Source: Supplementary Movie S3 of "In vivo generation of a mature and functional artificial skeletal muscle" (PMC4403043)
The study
The authors embed mesoangioblasts (vessel-associated muscle progenitor cells) in PEG-fibrinogen (PF), a light-cured hydrogel, and test how the cells behave in culture and after implantation in mice.

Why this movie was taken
It belongs to the in vitro description of adult C57 mouse mesoangioblasts in 3D gel, before implantation. Cells were mixed into 8 mg/ml PF, cured in a mould with long-wave UV, kept in growth medium for 24 h, then moved to serum-depleted medium intended to promote muscle fibre formation. The text places this movie at 15 days of 3D culture; the supplementary legend calls it an enlarged view of another movie, and the legend numbering does not fully match the text. Single greyscale panel that looks like transmitted light, with no visible fluorescent marker; the gel is thick, so parts may be out of focus. Whether these cells carried a lentiviral reporter is not stated. No clock or scale bar is visible; frame interval and magnification are not given. Many frames are repeats (about 241 distinct of 1188).

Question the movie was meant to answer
What do the cells in the gel look like after prolonged culture, and what movement, if any, is seen?

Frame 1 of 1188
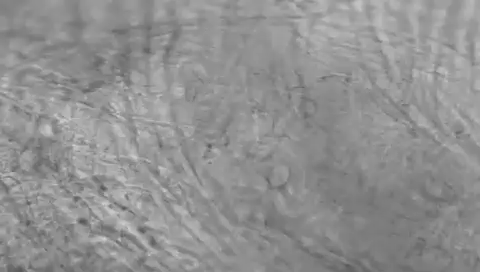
Mesoangioblasts are vessel-associated progenitors that, when serum is withdrawn, can leave the cell cycle, turn on the myogenic programme and fuse into multinucleated myotubes. Here they have lived for about 15 days inside PEG-fibrinogen, whose fibrinogen backbone offers adhesion sites and protease-cleavable sequences, so embedded cells can grip the matrix, spread and carve paths through it, while the PEG crosslinks set its stiffness. In other muscle cultures, mature myotubes assemble sarcomeres and may twitch spontaneously when calcium release drives actomyosin sliding; the movie tests whether anything here moves, and whether that movement looks like contraction, migration or passive drift.

The cells have clearly not stayed as isolated spheres: long, slender processes or fibres run roughly parallel in an oblique bundle, with a second aligned group on the opposite side of the field and others crossing at different angles and depths. Such alignment probably reflects cells pulling on the gel and guiding one another, and the length of the strands fits myotubes. Without a myosin or nuclear marker, though, elongated unfused cells lined up end to end remain possible. A few rounded bodies between the bundles may be unspread or dying cells. A single frame cannot show whether the fibres contract.

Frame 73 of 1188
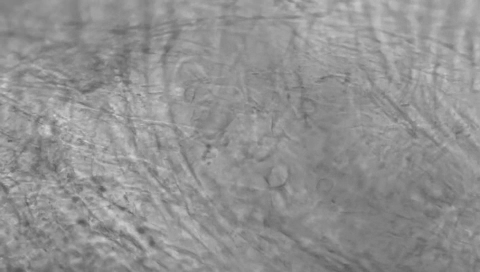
The fibre network is moving reversibly, which fits myotubes that contract and relax. The oblique bundle and the dark bodies among it shift together to a second position, return, shift again and stay there for several sampled moments, then come back, so the current arrangement closely resembles the first. The bundle moves further than the large round body and the fibres on the opposite side, which argues against simple stage movement or drift. Migration would not bring cells back repeatedly to the same places.

The probable engine is calcium-triggered actomyosin sliding, with adhesions to the fibrinogen passing the pull to the elastic gel, which helps the fibres recoil. Strands also gain and lose sharpness as they shift, so part of the motion is probably in depth. Neither calcium nor sarcomeres are visible, and many bodies may be carried passively. I cannot tell which position is the relaxed one, and without timing no beat rate can be given.

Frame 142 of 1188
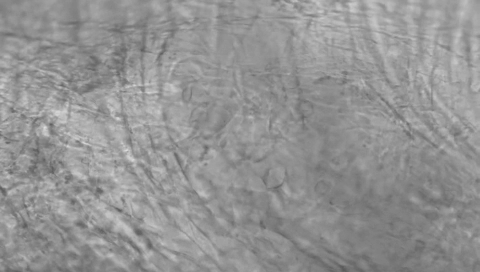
The fibre network keeps cycling between the same two arrangements and now comes to rest. It relaxes soon after frame 73, twitches briefly, relaxes, twitches again and has almost fully recovered at the current frame. The network spends most of this interval in the present layout and leaves it only briefly, so this is probably the relaxed state, with little cross-bridge tension, and the displaced layout is the contracted one. Each time the network is displaced, the long strand crossing the oblique bundle sharpens while a steeper fibre beside it blurs, then both reverse, so the tissue is probably tilting or moving in depth as well as sideways.

The large round body, the small ring near it and the opposite fibres all go the same general way, but unequally: the steep fibres travel about twice as far as the round body, and one end of the bundle moves against the vertical trend of its other end. Such deformation argues against a stage jump, which would carry everything equally. A few active myotubes could still be dragging many passive bodies through the shared gel, so I cannot say which cells generate the force.

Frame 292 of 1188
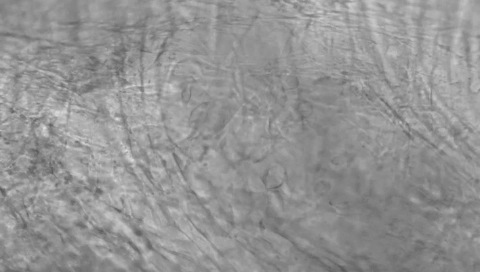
The fibre network settles from its last twitch and then stays quiet through the whole interval, the longest rest so far. A small residual offset, a few per cent of a full twitch, disappears at the start. After that the tissue creeps very slowly further in the recoil direction, by a little under a tenth of a twitch in all, before the current frame. If the movement is contraction, the cells are polarised here with few cross-bridges pulling, and the fibrinogen gel goes on relaxing viscoelastically once the load is gone. This long-held state is therefore the relaxed one.

The bundle and the opposite fibres creep together and the large round body slightly less, so the settling is shared through the gel; a slow mechanical drift of the culture could look the same at this small size. Changes in the crispness of faint outlines are too small and too tied to video compression to report depth. No fibre visibly grows, fuses or migrates, so the architecture is stable.

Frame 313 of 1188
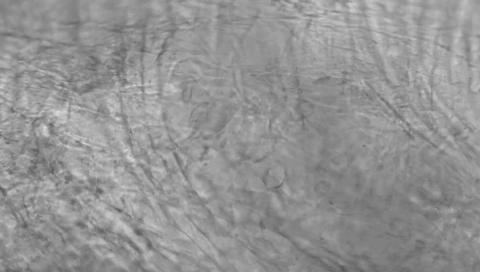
The fibre network goes through one whole twitch: rest, rapid displacement and slower recovery. The bundle is quiet at first, jumps to its full displacement between two successive images, is still more than halfway displaced at the next, and has regained its resting layout by the current frame. Fast onset with slower recovery fits muscle: calcium release recruits actomyosin quickly, while calcium re-uptake, cross-bridge detachment and gel recoil take longer. Images are evenly spaced, so the asymmetry is real, but without a clock it has no duration.

The long strand crossing the bundle sharpens at peak displacement while a steep fibre beside it blurs, then both reverse, so the tissue probably also moves in depth. The steep fibres travel more than twice as far as the large round body, and the opposite fibres' region shortens by about 1.6% along its own axis. This internal shortening argues against a stage jump and is not what a simple focus change would give, although tilting in depth could exaggerate it. Which cells actively pull is not resolved.

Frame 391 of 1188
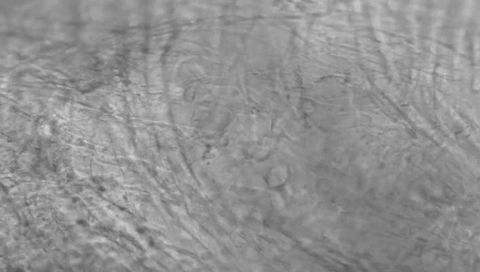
The fibre network rests, then abruptly starts another twitch. The oblique bundle holds its relaxed layout through nearly the whole interval, creeping only very slightly, then shifts between two successive images at the end. A long quiet phase broken by a sudden jump fits myotubes that stay polarised until a spontaneous depolarisation releases calcium from their stores and engages actomyosin. It supports reading this quiet layout as rest.

The crossing strand sharpens again while the steep fibres beside it blur, as at the previous peak. The displacement is about four fifths of the previous one but has the same pattern across the tissue, probably because the same contractile fibres pull through the same gel attachments, a little less strongly. The round body, small ring and opposite fibres move the same way by less than the steep fibres, and the opposite fibres' region shortens by about 1.3% along its axis, so a stage jump does not explain the event. The actively pulling cells remain unidentified, and recovery has not yet been seen. This rest is about half as long as the one before it, so firing is irregular.

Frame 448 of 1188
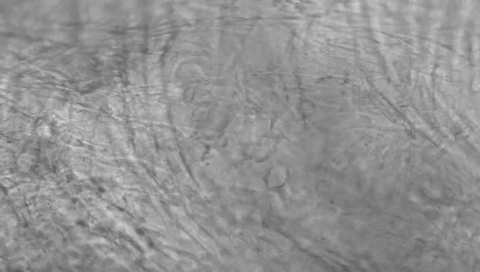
The fibre network finishes the twitch that was under way, rests, and is then caught in the rise of what is probably another. The displaced state lasts about two images, after which the oblique bundle is back in its relaxed layout: the crossing strand has faded and the steep fibres beside it are sharp again. It holds that layout through nearly the whole interval. Such a complete return suggests that the cells detach their cross-bridges as calcium is pumped back into stores, and that the gel recoils elastically without the adhesions slipping.

At the current frame the bundle has shifted about halfway, with the crossing strand only partly sharp and the steep fibre still visible. The image just before was at rest, so this is a rising contraction or a weaker one, not recovery from an earlier peak. The previous recovery was nearly complete within one image, so it adds no support to my frame 313 idea of slower relaxation. The round body and opposite fibres shift by nearly as much as most of the bundle, while the steep fibres go furthest, which still fits local pulling spread through the shared gel.

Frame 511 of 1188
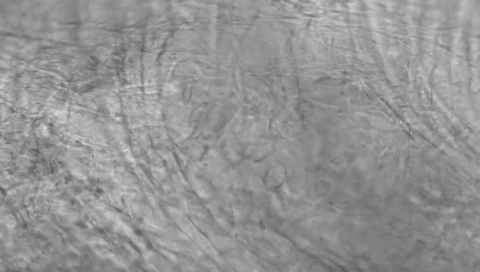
The fibre network fires a burst of three contractions and then rests. The half-risen movement at frame 448 grows to a full displacement, almost recovers, and is followed at once by a second, larger twitch; after a short rest a third of the same size follows near frame 491. The bundle then relaxes and settles into a stable layout by the current frame. Such clustering fits myotubes whose membranes fire again soon after the first depolarisation, each time releasing calcium to actomyosin. The second and third twitches move the tissue about a quarter further than the first, perhaps through fuller recruitment or calcium left over from the preceding twitch.

Each full peak is reached abruptly, and the later two relax through a partly displaced image before a small final tail, as expected from cross-bridges detaching and a viscoelastic gel settling. The crossing strand sharpens and the steep fibres blur at each peak and then both reverse, so attachments do not visibly slip. The steep fibres again travel more than twice as far as the large round body, which favours pulling near the bundle over a stage shift, although the contracting cells are not identified.

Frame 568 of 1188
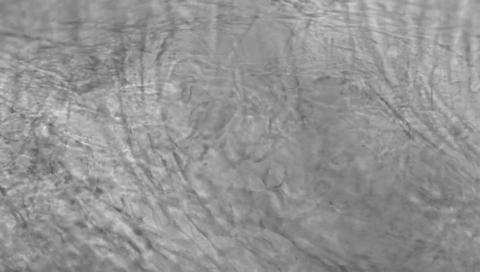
The fibre network stays at rest throughout this interval: the oblique bundle, the crossing strands beside it, the large round body and the opposite fibres all keep their relaxed layout, with no twitch in any image. If the earlier jumps were contractions, the myotubes are probably polarised here, with calcium held in their stores and few cross-bridges pulling. A twitch shorter than the gap between images could be missed, and without a clock the rest has no duration.

The whole tissue creeps very slowly in the recoil direction, by about a twentieth of a full twitch, much as it did during the earlier long rest. Continued viscoelastic relaxation of the unloaded fibrinogen gel would explain this; slow mechanical drift would look the same. The movement is too small and too uniform to be crawling or remodelling. The strands keep their arrangement, so the attachments probably still hold.

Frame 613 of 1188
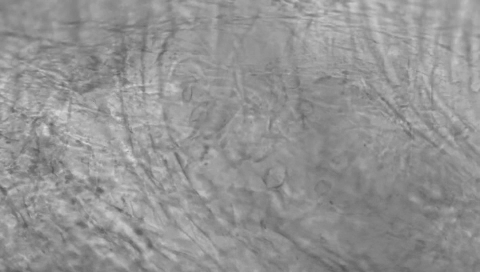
The fibre network breaks its rest with two contractions in close succession. The oblique bundle jumps to full displacement for about one image, returns to rest, then jumps again and stays displaced for about three images before nearly relaxing by the current frame. Quiet stretches followed by clustered events would fit myotubes whose membranes depolarise irregularly, releasing calcium to actomyosin each time. Images are evenly spaced, so the second displacement really is longer, perhaps because calcium stayed high or closely spaced firings fused.

Both times the crossing strand sharpens and the steep fibres blur, so the same deformation recurs and reverses, with no sign that attachments slip. The bundle is left offset by about a seventh of a twitch at the current frame, probably the tail of gel settling. The large round body shifts slightly less than the dark bodies in the bundle and less than half as far as the steep fibres. The opposite fibres' region shortens by about 1.6-1.7% along its axis, so local pulling through the shared gel fits better than a stage shift. Depth motion could contribute.

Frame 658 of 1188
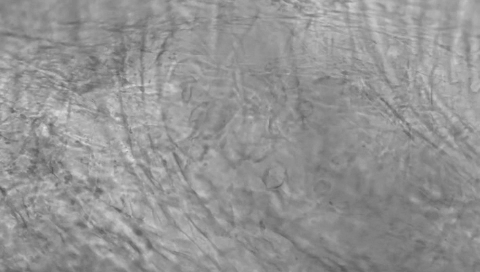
The fibre network completes its relaxation and then stays quiet, with no new twitch in any image. The steep fibres in the oblique bundle slip back by less than their own width, and the whole network loses the small offset, about a seventh of a twitch, that it still had at frame 613. Most of that offset disappears early and the rest fades gradually. If these are contractions, the last attached cross-bridges have probably let go, while the fibrinogen gel settles viscoelastically toward its resting shape.

The opposite fibres settle by about as much as the bundle and the large round body somewhat less, the same order as in a full twitch. The recoil is therefore shared through the gel rather than confined to the bundle. The strands keep their arrangement, with no visible growth, fusion or crawling. Quiet after a cluster of events fits irregular spontaneous firing, though twitches shorter than the gap between images could be missed.

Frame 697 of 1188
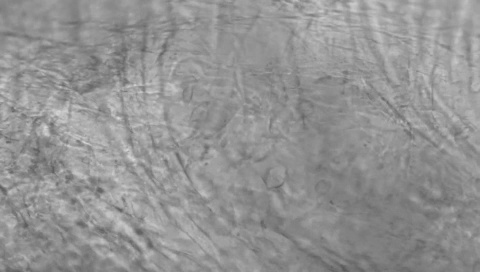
The fibre network fires two twitches, separated by a short rest. The oblique bundle jumps to its displaced layout, recovers over the next two images, holds still, then jumps again and has mostly recovered now. The deformation is alike at both peaks: the crossing strand sharpens, the steep fibres blur and the dark bodies among them move the same way. The second peak is about 15% larger, although a brief maximum could fall between images. Repeated deformation of one pattern fits the same myotubes being recruited each time, with attachments that do not slip. The varying size suggests that recruitment or calcium release is not strictly all-or-none.

In the current frame the whole network is still displaced by about a fifth of a twitch, the round body a little less than the bundle. That fits residual tension or slow settling of the shared gel. At both peaks the round body moves somewhat less than the dark bodies and less than half as far as the steep fibres, while the opposite fibres' region shortens by about 1.6-1.7% along its axis. This favours pulling within the tissue over an external jolt, but depth motion complicates the comparison and the active cells are unidentified.

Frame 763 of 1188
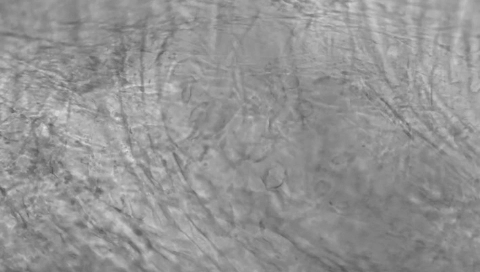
The fibre network finishes relaxing and then rests, with no new twitch in any image. The oblique bundle gives up the remaining fifth of a twitch, mostly at the start, and then creeps back only very slightly. If the last event was a contraction, this is its tail: the remaining cross-bridges probably detach as calcium returns to its stores, and the stretched fibrinogen gel settles.

The opposite fibres recoil nearly as far as the bundle, and the large round body about two thirds as far, so the settling spreads through the whole gel as in the earlier tail. A shared elastic matrix that links active and passive regions would produce this.

Several faint rounded outlines between the bundles, perhaps unspread or dying cells, keep their places. Their slightly clearer edges now can be explained by video detail rebuilding after motion, so they say little about depth. The cells show no visible crawling, growth or fusion.

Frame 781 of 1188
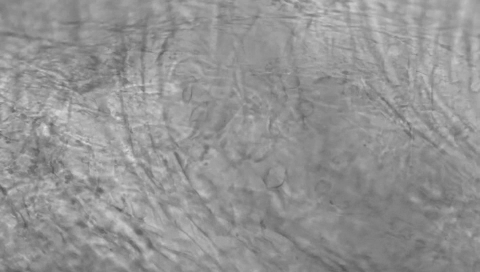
The fibre network fires one more contraction, this time held before it releases. The oblique bundle leaves rest in a single image step, stays near its displaced layout over about three images while slipping back slightly, then nearly regains rest by the current frame. The hold is as long as that of the second twitch before frame 613. Calcium probably stays high long enough to keep cross-bridges cycling, through a prolonged release or closely spaced firings.

The crossing strand sharpens and the steep fibres blur as before, then both reverse, so the cells' grip on the gel again appears intact. After the slow slip, most of the return happens in one image step, leaving about a seventh of the displacement. That fits fast cross-bridge detachment followed by a small, slower settling of the gel.

The large round body moves the same way, less than the dark bodies and less than half as far as the steep fibres, and the opposite fibres' region shortens by about 1.7% along its axis. Pulling within the tissue therefore fits better than a stage shift, although the active cells are not resolved.

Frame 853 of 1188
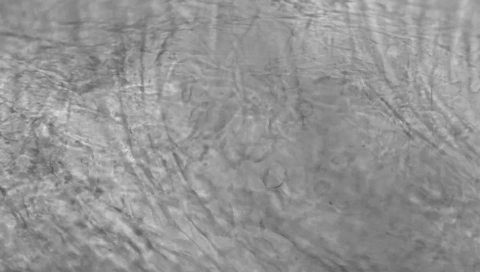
The fibre network finishes relaxing from the held contraction and then rests, with no new twitch in any image. The dark steep fibre in the oblique bundle slips back by less than its own width and then holds, and its neighbours stay sharp, as in the earlier resting layouts. If the last event was a contraction, calcium has probably returned to the stores, the last cross-bridges have let go and the fibrinogen gel has settled around the cells. The return to the same layout after a longer hold again suggests that attachments did not slip.

The opposite fibres also move slightly, about as far as the bundle, while the large round body moves a little less. This small tail is therefore shared through the gel, as after the earlier events, and does not point to one recoiling bundle. No cell visibly crawls, grows or fuses.

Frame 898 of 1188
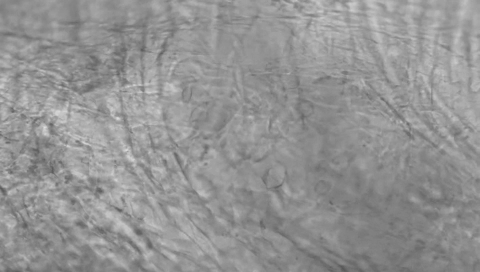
The fibre network fires two twitches and then rests. The first begins soon after frame 853, rises over two images to a somewhat smaller displacement and returns to rest. The second, near frame 887, jumps to full size in one image step and is mostly back by the next image. A two-step rise followed by an abrupt, larger twitch would fit myotubes recruited less synchronously the first time and more fully the second, although unequal calcium release could do the same. At both peaks the crossing strand sharpens across the bundle while the steep fibres blur, then both reverse, so the same deformation recurs and the cells' grip on the gel appears intact.

Recovery from the second twitch ends in a small tail that is just still present at the current frame, as expected from a viscoelastic gel. The steep fibres move more than twice as far as the large round body, and the opposite fibres' region shortens by about 1.4-1.7% along its axis, which favours pulling within the tissue over a stage shift. No cell visibly crawls or fuses.

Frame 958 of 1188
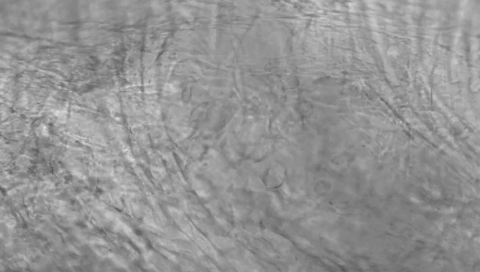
The fibre network rests throughout this interval: the oblique bundle and its crossing strands, the large round body and the opposite fibres keep their relaxed layout, with no new twitch in any image. If the earlier jumps were contractions, the myotubes are probably polarised again, with calcium back in the stores, few cross-bridges pulling and the fibrinogen gel near its resting shape. The tissue gives up the last few per cent of the previous twitch early on and then scarcely moves, in line with viscoelastic settling and adhesions that still hold.

The faint rounded outlines, between the bundles and among the opposite fibres, stay where they were. Small changes in their crispness follow the video compression and do not show that the tissue or the focus has moved. No cell visibly crawls, grows or fuses, and twitches shorter than the gap between images could be missed.

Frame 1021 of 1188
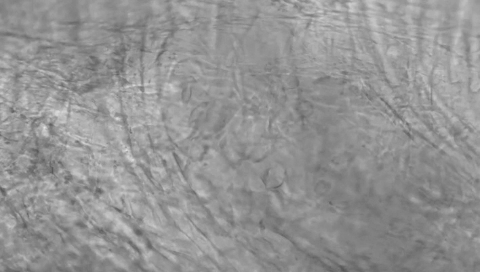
The fibre network fires one full-sized twitch soon after frame 958, then rests. The oblique bundle leaves its relaxed layout in a single image step: the crossing strand sharpens across it and the steep fibres blur. The next image is still partly displaced, and the one after is almost back at rest. A single depolarisation, with calcium then pumped back into the stores and the gel recoiling, would fit. The dark bodies move about as far as in most earlier events, so this is an ordinary contraction rather than a weak one. A small tail of a few per cent fades before the current frame.

The steep fibres travel more than twice as far as the large round body, and the opposite fibres' region shortens by about 1.6% along its axis, so the deformation is again internal to the tissue. A stage jump would not do this, although depth motion could contribute and the force-generating cells are not identified. No cell visibly crawls or fuses.

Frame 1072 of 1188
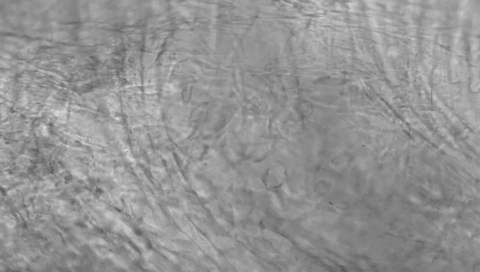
The fibre network fires another full-sized twitch, then rests. The oblique bundle is displaced in one image step just after frame 1021, with the crossing strand sharp across it and the steep fibres blurred. One image later about four fifths of the movement has reversed, and a small remainder then fades while the layout holds. A single depolarisation, with calcium quickly pumped back into its stores and the gel recoiling elastically with slight viscous lag, would fit. The peak is slightly larger than the previous one and has the same pattern across the tissue, as if the same cells pull on the same attachments.

The large round body moves about as far as most of the field but less than half as far as the steep fibres, while the opposite fibres' region shortens by about 1.8% along its axis. A shared gel carrying passive bodies while cells within it pull explains both; a stage jump would move all of them equally. No cell visibly crawls or fuses.

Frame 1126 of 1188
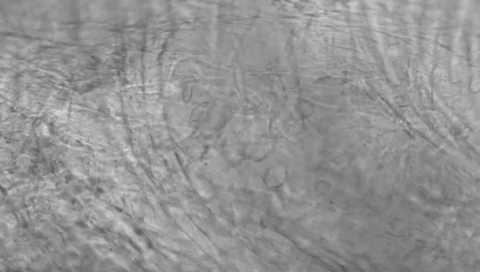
The fibre network fires two more contractions in this interval, with a rest between them. The first comes just after frame 1072: the oblique bundle jumps to its full displacement in one image step, with the crossing strand sharp and the steep fibres blurred, and is largely back by the next. The network then rests until shortly before the current frame. There it makes a small shift first, about a fifth of a twitch, and then jumps to nearly full displacement. The small first step could be a few myotubes firing ahead of the rest, or the slow start of one contraction.

At the current frame the network has almost relaxed, with about a seventh of the displacement left, so the gel is still settling. Both events repeat the earlier deformation: the steep fibres move more than twice as far as the large round body, and the opposite fibres' region shortens by about 1.6-1.9% along its axis. This fits contraction within an elastic gel whose attachments hold, and does not fit a stage jump. No cell visibly crawls or fuses.

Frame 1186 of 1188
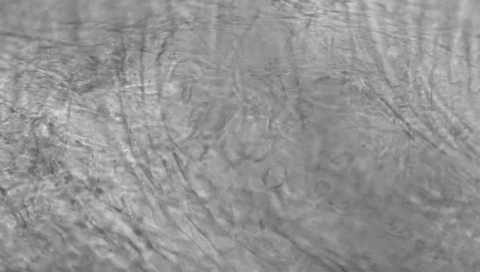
The fibre network completes its last relaxation and ends the movie at rest, with the oblique bundle, its crossing strands, the large round body and the opposite fibres keeping their relaxed layout and no new twitch in any image. The small offset left from the twitch just before frame 1126 disappears early, and a very slight creep in the recoil direction follows. That explains why the dark steep fibre now lies slightly off its earlier place: the gel has finished settling. The myotubes are probably polarised, with calcium back in their stores and few cross-bridges pulling.

Across the movie, elongated, aligned cells repeatedly moved and returned to nearly the same layout, with no visible crawling or fusion. The steep fibres moved furthest and the opposite fibres' region shortened along its own axis at each peak, so the tissue deformed rather than being carried as one piece. Intermittent spontaneous contraction in an elastic gel is therefore my best explanation. The individual cells that generate the force remain unidentified, and tilting in depth may add to the apparent shortening.

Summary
Over 15 days in PEG-fibrinogen, the mesoangioblasts have formed aligned, elongated structures, probably myotubes, anchored in an elastic gel. The movie has no clock, so times are frame numbers; each image is held for about five frames, so intervals can be compared but not converted to seconds. The network switches abruptly between a resting layout (658, 898, 1186) and a displaced one (391, and already at 1), then returns. There are 21 displacements: at the start, then beginning near 21, 71, 107, 131, 301, 391, 447, 461, 491, 571, 597, 661, 691, 767, 857, 887, 961, 1025, 1075 and 1115–1121. The longest rest runs from about 141 to 300. Most displacements rise within one image and recover over two or three, often with a small tail. My best explanation is spontaneous depolarisation, calcium release and actomyosin sliding, with adhesions pulling the gel and elastic recoil restoring it. The near-identical resting layouts suggest that attachments hold. I saw no crawling, growth or fusion.

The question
The movie shows elongated, largely aligned cells at several depths, with scattered rounded bodies. It also shows intermittent, reversible movement: compare 391 with 658, 898 and 1186. Repeated return rules out migration as the main cause and makes passive drift unlikely. The movement is a deformation: steep fibres travel more than twice as far as the round body, and the opposite fibres' region shortens by about 1.3–1.9% along its axis at each peak. A stage jump cannot do this, and a simple focus change is a poor fit, though depth tilt may add to the apparent shortening. Spontaneous twitching is therefore the likeliest explanation. Earlier work also reports spontaneously contracting, myosin-positive mesoangioblast fibres in this gel (PMC3579757). The force-generating cells are unidentified. Myotube identity here needs myosin and nuclear markers; beat rate needs true timing.

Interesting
1. The same deformation recurs: the crossing strand sharpens, steep fibres blur, and the pattern of movement is nearly the same in every event, although its size varies from about 2.9 to 4.8 pixels. One contractile group may be recruited to varying degrees, tilting the shared gel. High confidence in the pattern, low in the cause. Test with calcium imaging, embedded beads for displacement mapping, and a myosin inhibitor.

2. Events are irregular: singles, pairs, a burst of three (447–497), two held displacements (597–609, 767–779) and long rests. This could reflect unstable membrane potential or coupling between myotubes; cultured rat myotubes can fire in near-synchronous bursts, apparently through electrical connections (PMC5095645). High confidence in the irregularity, low in the cause. Test with fast voltage or calcium imaging, and tetrodotoxin to block sodium-channel firing.

3. Rounded bodies persist among the fibres (the large body and small ring in 391–1186). They could be unfused reserve progenitors, dying cells or gel voids. Moderate confidence that they persist, low in their identity; video compression alters their fine outlines. Test with viability dye, nuclear stain and Pax7 or myogenin staining, then see whether survivors differentiate when replated.

